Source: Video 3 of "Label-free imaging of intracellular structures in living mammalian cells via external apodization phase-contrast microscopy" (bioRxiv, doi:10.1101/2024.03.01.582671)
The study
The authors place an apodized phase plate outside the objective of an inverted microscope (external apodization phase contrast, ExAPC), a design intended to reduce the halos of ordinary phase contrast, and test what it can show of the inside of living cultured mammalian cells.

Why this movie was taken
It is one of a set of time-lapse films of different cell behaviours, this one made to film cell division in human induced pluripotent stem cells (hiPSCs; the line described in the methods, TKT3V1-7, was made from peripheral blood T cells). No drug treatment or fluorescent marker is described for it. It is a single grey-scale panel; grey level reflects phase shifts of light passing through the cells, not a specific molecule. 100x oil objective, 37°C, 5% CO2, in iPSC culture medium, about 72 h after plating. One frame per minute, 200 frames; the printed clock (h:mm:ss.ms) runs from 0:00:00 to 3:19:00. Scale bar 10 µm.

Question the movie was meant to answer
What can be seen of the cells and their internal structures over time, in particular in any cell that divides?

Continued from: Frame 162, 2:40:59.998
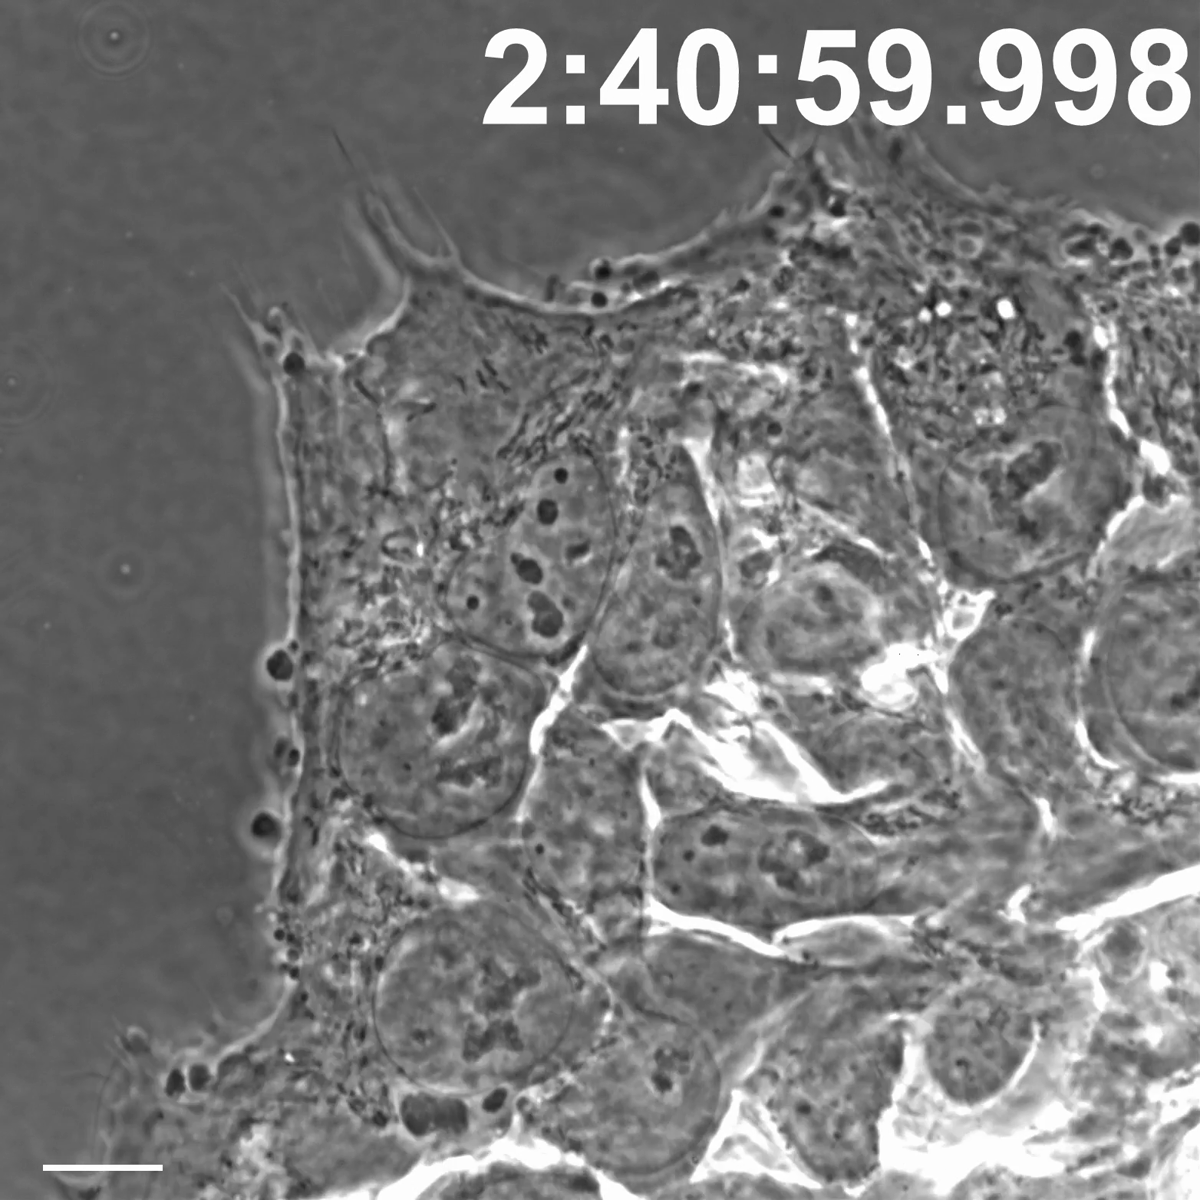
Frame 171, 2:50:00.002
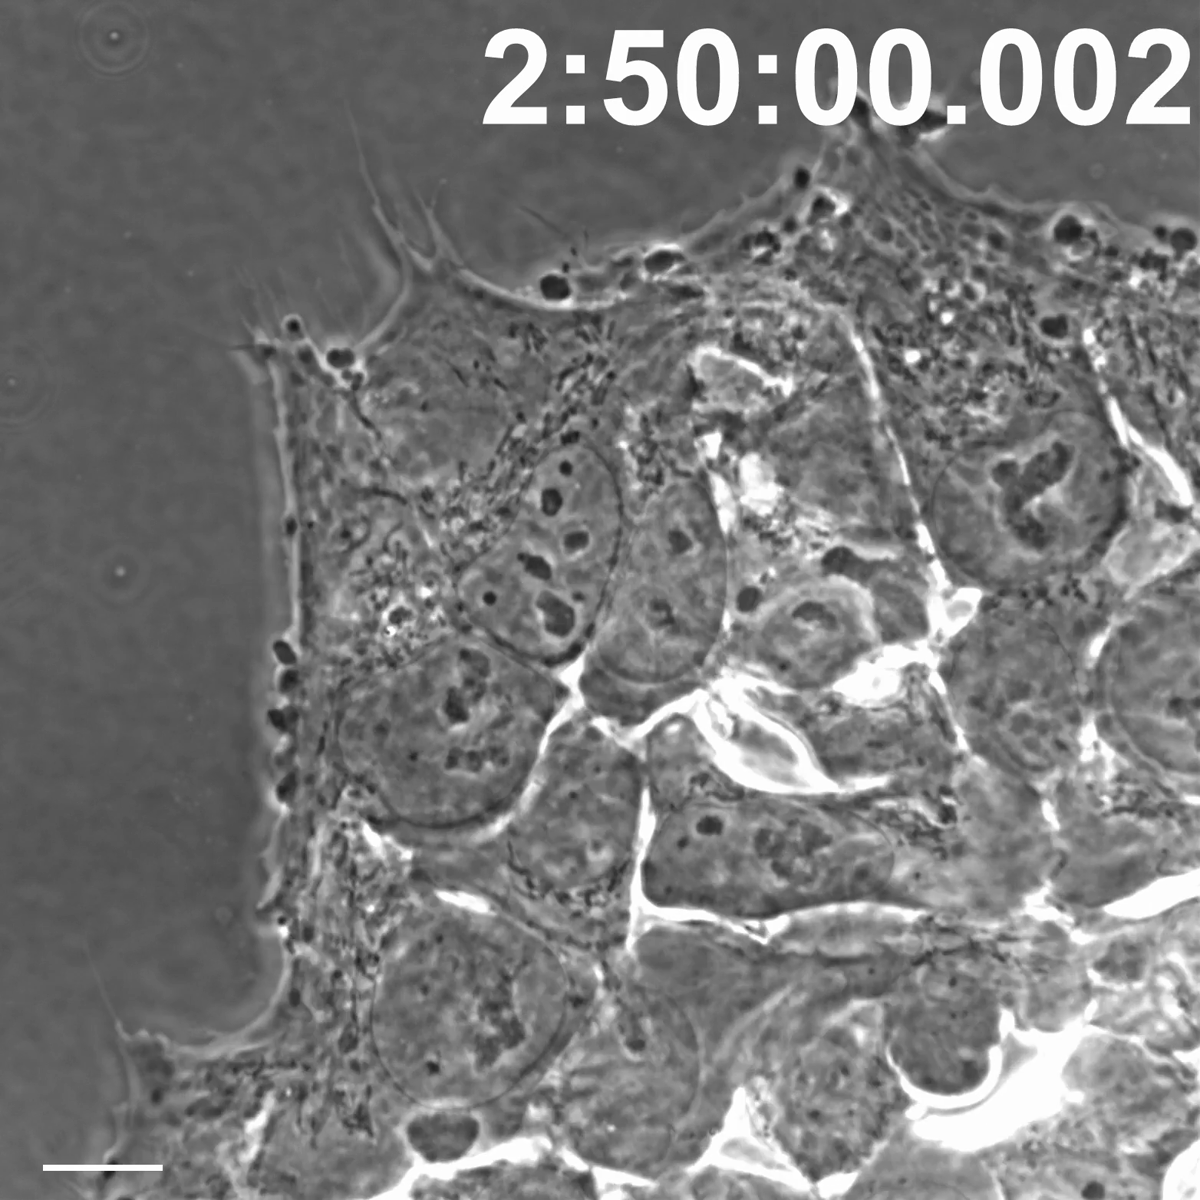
The deep cell's compact half keeps pulling in. Its speckled oval lengthens by 2:44, then rounds into a smooth lobe bulging into a widening gap, and by 2:50 its steep rim is free of neighbours on the lower side. Cortical contraction with loss of adhesion would explain this and would suit a post-mitotic daughter. The mottled body across the gap remains the likeliest sister, still without a clear nucleus. The finely spotted cell on the lobe's other side is not a candidate: a seam already separated it from the deep cell before the split, and it is the visible daughter of the earlier lower-border division.

The first division's upper daughter keeps one lobed nucleus with sharp nucleoli. Its right neighbour's nucleus becomes shorter and broader while a smooth cytoplasmic lobe shows below it against the cleft, probably as junction tension shifts. The lower daughter remains wedged between neighbours, with abscission unresolved.

Below, the smaller of the two dense bodies is no longer separate by 2:44, having merged or moved out of focus. Blebbing spreads along the left side margin, from a few bodies to a row by 2:46, while a large lower-left bleb at 2:44 is soon gone.

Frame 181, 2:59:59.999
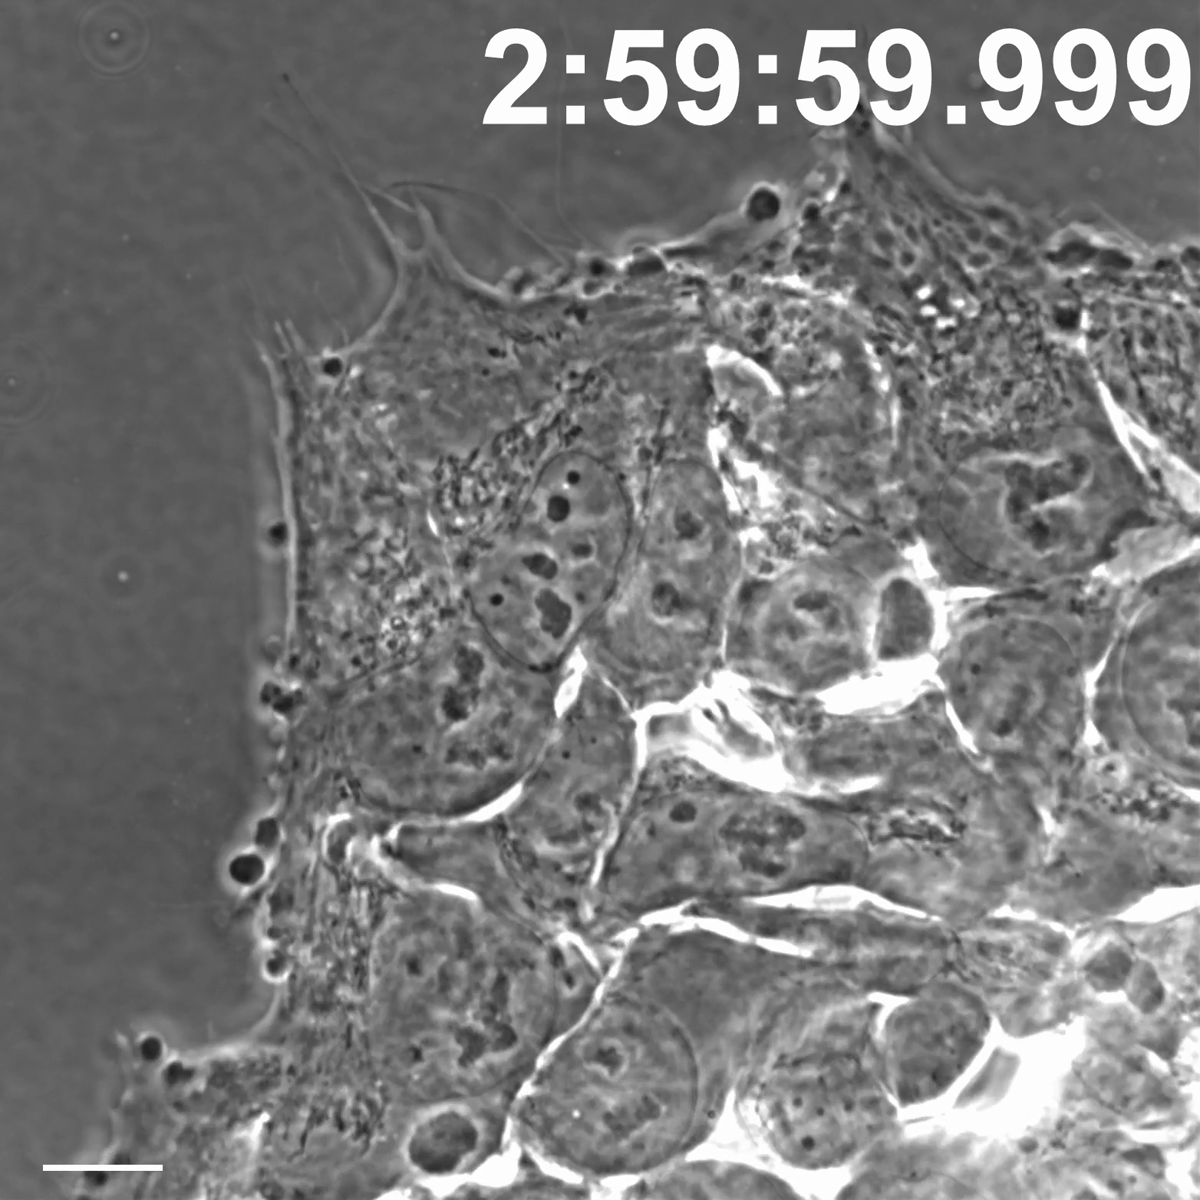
Cells from two divisions sit side by side deep in the colony. The visible daughter of the lower-border division now has a rounded nucleus with an envelope-like rim, several small dense spots and one larger one by 2:59–3:00, about an hour and a half after its furrow, fitting growing or fusing nucleoli. The compact lobe beside it, left by the later split, is still without a clear nucleus, as expected about 20 minutes after division. It shortens and gains a rim on its other side, so it is losing contact there too. Across the gap, its likely sister takes on a rounded, faintly outlined zone.

Junctions around them are also yielding. From about 2:52 a seam opens and extends diagonally, outlining a deep cell whose nucleus and nucleoli become clear; actomyosin tension is probably peeling its contacts apart. Nearer the first daughters, a smooth lobe is squeezed into a compact, bright-rimmed oval beside an interphase nucleus. The upper daughter keeps its lobed nucleus; the lower one's nucleoli sharpen again.

The remaining soft body rounds up with a bright halo, which would fit a vacuole around engulfed material or simply detachment. Large blebs at the upper-left corner appear by 2:57 and mostly collapse by 3:00.

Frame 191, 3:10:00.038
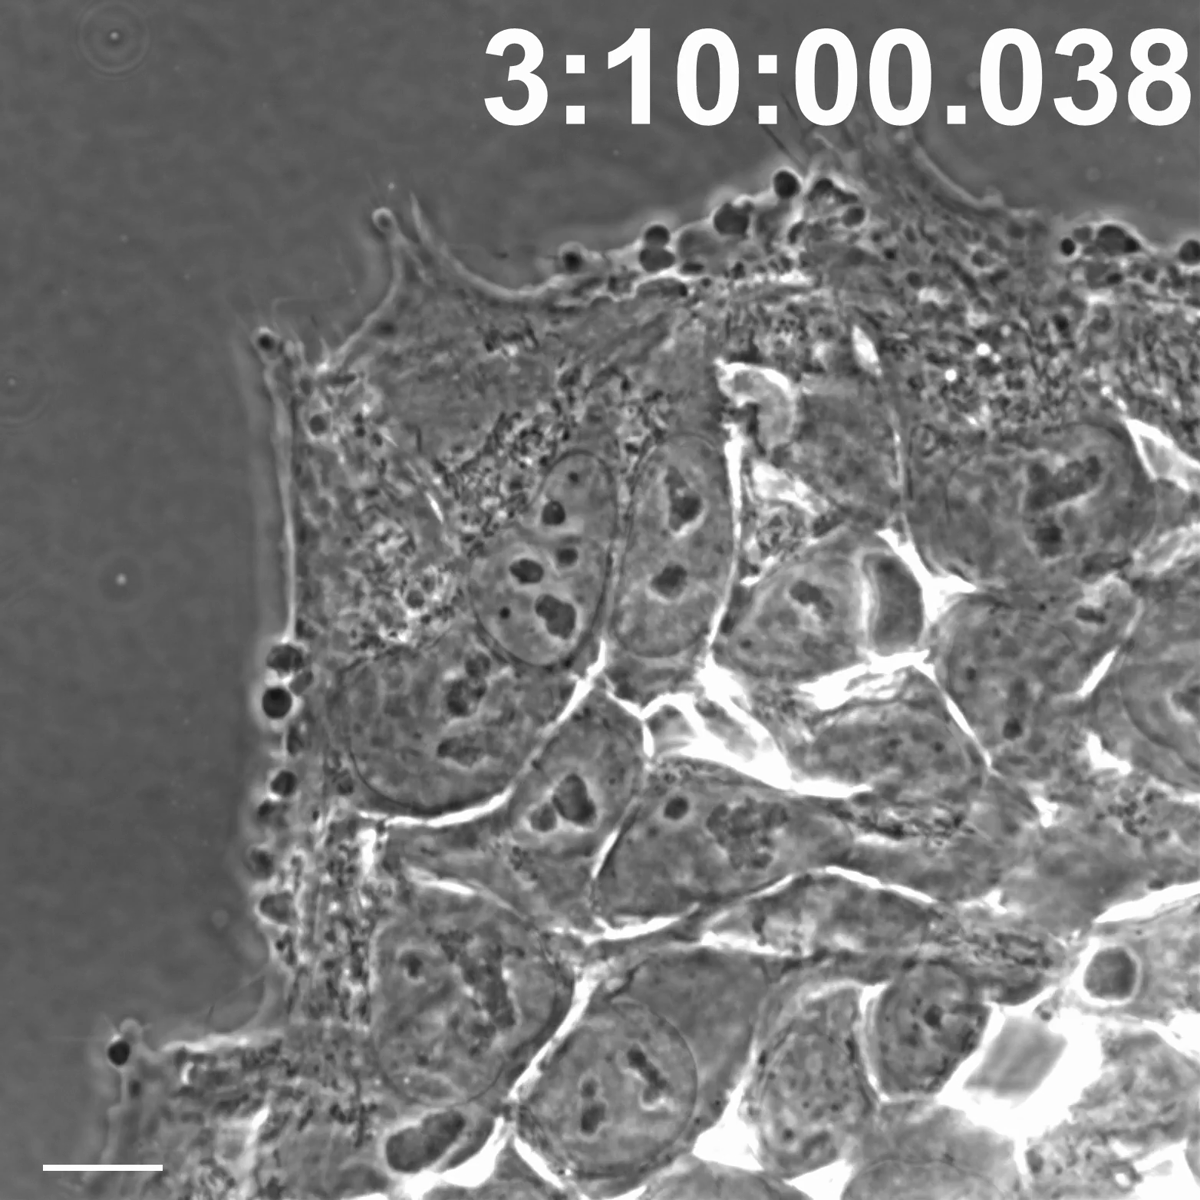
The third division looks firmer. The compact deep lobe, nearly featureless at 3:00, gains a dense body by about 3:05, and by 3:08–3:10 this sits within a rounded, nucleus-like zone. It is probably a nucleolus reforming as rRNA synthesis resumes, some 25 minutes after the split. The body across the gap enlarges and stays mottled, without a distinct nucleolus, so sisterhood rests on position and timing, with no furrow or bridge seen. On the lobe's other side, the lower-border division's daughter keeps its round nucleus, now with one prominent compact nucleolus among finer spots.

The first division's lower daughter has one large and one smaller nucleolar body, conspicuous from about 3:05–3:07, fitting growth or fusion; its sister keeps a lobed, multi-nucleolar nucleus. The pocket between them narrows to a seam, with abscission unresolved.

Below, a flattened profile between two seams thickens into a speckled lens, perhaps a cell wedging between neighbours. The soft body loses its bright halo and becomes a two-lobed sausage, weakening the idea of a stable vacuole around it. At the free edge, the upper-left process retracts to a knobbed stub, and blebs multiply along the upper border by 3:10.

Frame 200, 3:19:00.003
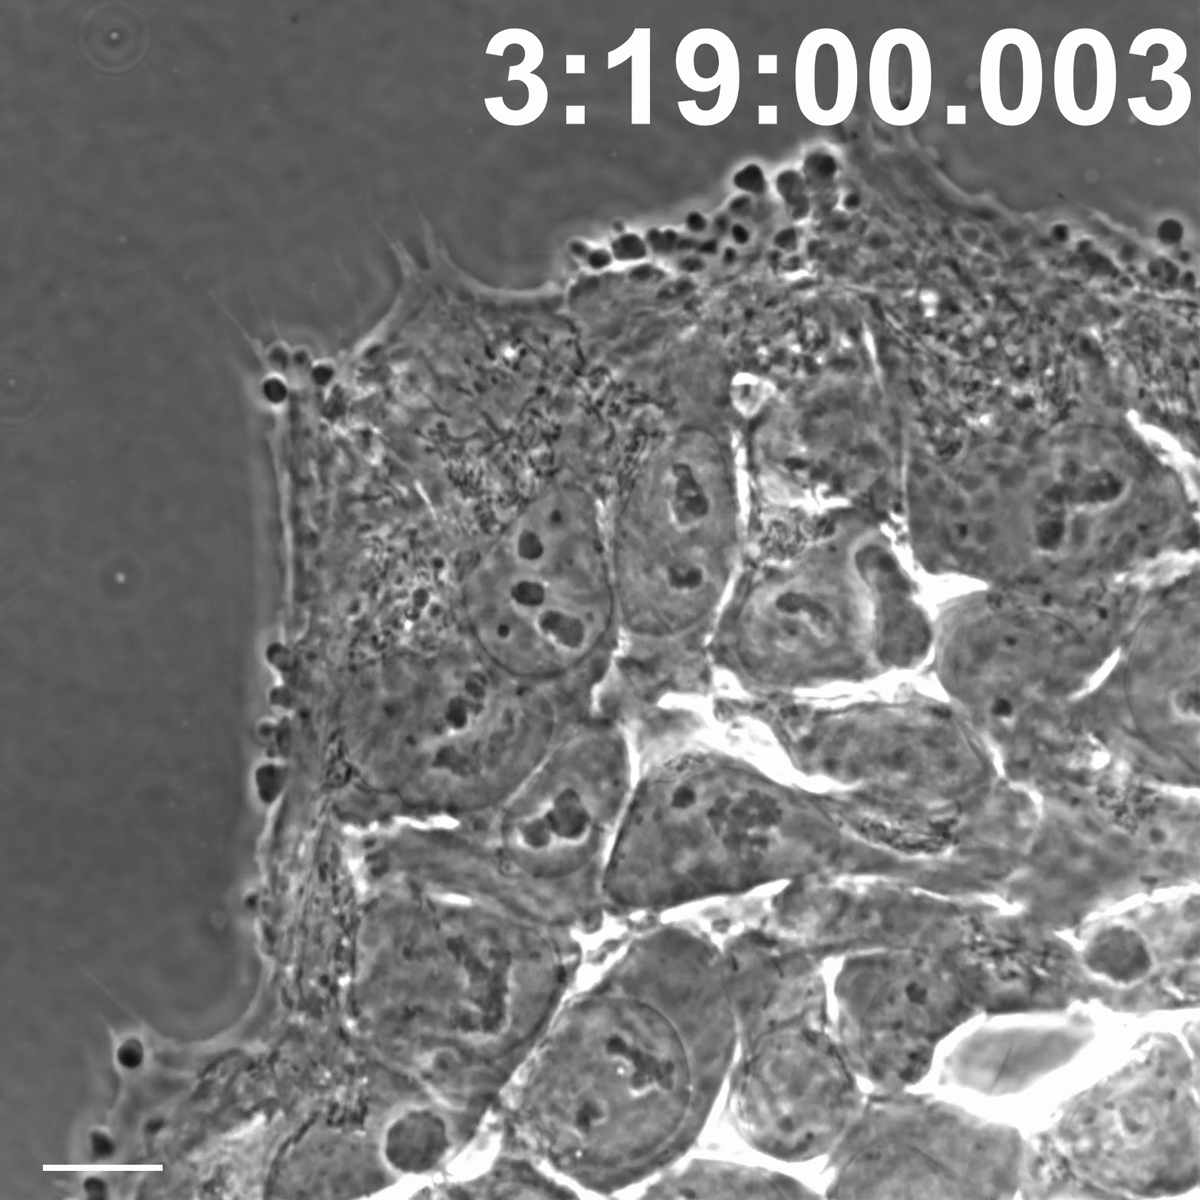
All three divisions end the film in early interphase, at different stages. In the first pair, nuclei are still maturing almost two hours after nucleoli reappeared. The lower daughter's nucleolar bodies gather into one lobed cluster inside a now clear envelope, fitting nucleolar fusion. The upper daughter's nucleus shortens into a smoother egg shape, strengthening the single-lobed reading. The lower daughter's seam with its left neighbour fades as they press together or overlap, but a cleft persists between the sisters, and abscission is never resolved.

The lower-border division's visible daughter has a small, round, clearly outlined nucleus with only faint spots at this focus. In the third, probable division, the compact lobe broadens around a visible nucleolus, as if re-spreading, and the body across the gap spreads into a large, rounded cell with dense spots from about 3:15. That supports two early-G1 sisters, though no furrow was seen. The gap between them stretches from a box into a lens, probably pulled by contractile neighbours.

The soft body rounds from a sausage by 3:12, behaving like a deformable, tension-bearing body. The knobbed stub is withdrawn by 3:12; blebs reappear at that corner, and upper-border blebs thin, then return by 3:14, continuing the cycles.

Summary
These iPSCs form a cohesive epithelial-like colony, so a dividing cell must remodel its interior while staying among its neighbours. A large border cell showed prophase-like clumps from about 0:27, lost its nucleoli by 0:34 and showed condensed chromosomes by 0:36–0:38, then rounded up. Its chromosomes stood in a metaphase row at 1:02–1:05, split into two sets at about 1:06–1:08, roughly 12 µm apart by 1:13, and the cell furrowed at 1:14–1:17, about 40 minutes after nucleolar loss. Falling Cdk1 activity and RhoA-driven actomyosin, known from other cells, would explain the exit and the cut.

The daughters re-spread from about 1:20 and regained small nucleoli from about 1:28, which became fewer and larger. Their nuclei were clearly outlined by about 2:02 (lower) and 2:16–2:30 (upper), and still reshaping at 3:19. A second cell, at the lower border of the field, rounded with condensed rods by 0:51, furrowed at 1:30–1:33 and regained nucleoli in its visible daughter by about 1:48. A third, deep cell condensed rods by about 2:16 and probably divided at 2:39–2:41. Throughout, neighbours shifted their contacts and the free edge alternated between blebbing, thin processes and retraction.

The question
The movie answers it well for the nucleus and chromosomes. Without label, phase contrast shows nucleoli, nuclear envelopes, condensed chromosomes, granules, threads and cell borders. In the border cell the evidence runs from intact nucleus (0:00), through condensation (0:27–0:32), nucleolar loss and rods (0:34–0:45), a metaphase row between smooth spindle zones (1:02–1:05), separating chromosome sets with trailing arms (1:08–1:15) and furrowing (1:14–1:17), to nucleoli returning (1:28–1:45) and maturing nuclei (2:30, 3:19). Organelles are excluded from the spindle region and later crowd the bridge. It does not show spindle fibres, a distinct midbody or abscission. The other two divisions are partly cut off or blurred; the third lacks a visible furrow. Threads are only probably mitochondria, and focus often limits what can be read in thick, rounded cells.

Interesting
1. The upper daughter's chromosomes formed a lobed crescent facing the furrow (1:17–1:19); it then rebuilt two nucleolus-bearing zones (1:36–2:05) that came together into one notched nucleus by 2:30 and an egg shape by 3:19. This could be a lobed nucleus, shaped by that crescent and smoothing as it expands, or two closely apposed nuclei. I favour one nucleus, moderately sure. Lamin and H2B reporters with z-stacks would decide, and would show any missegregation.

2. A dense body below the dividing cell was pinched into an hourglass (1:48–1:50), moved about 9 µm, became a crescent beside a neighbour's nucleus (2:02), and from 2:08 seemed to pass into a second body beyond its tail. It could be a cell fragment being engulfed, or a mobile protrusion. That it deforms is fairly sure; its identity is not. Mosaic membrane labels plus LAMP1 could test uptake.

3. Blebs repeatedly appeared and collapsed at particular edge sites, often within minutes, while nearby margin extended processes. Local contractility or weak membrane–cortex attachment could cause this. I am confident in the cycling, less in the cause. F-actin, ezrin and myosin reporters, with ROCK inhibition, would test it.

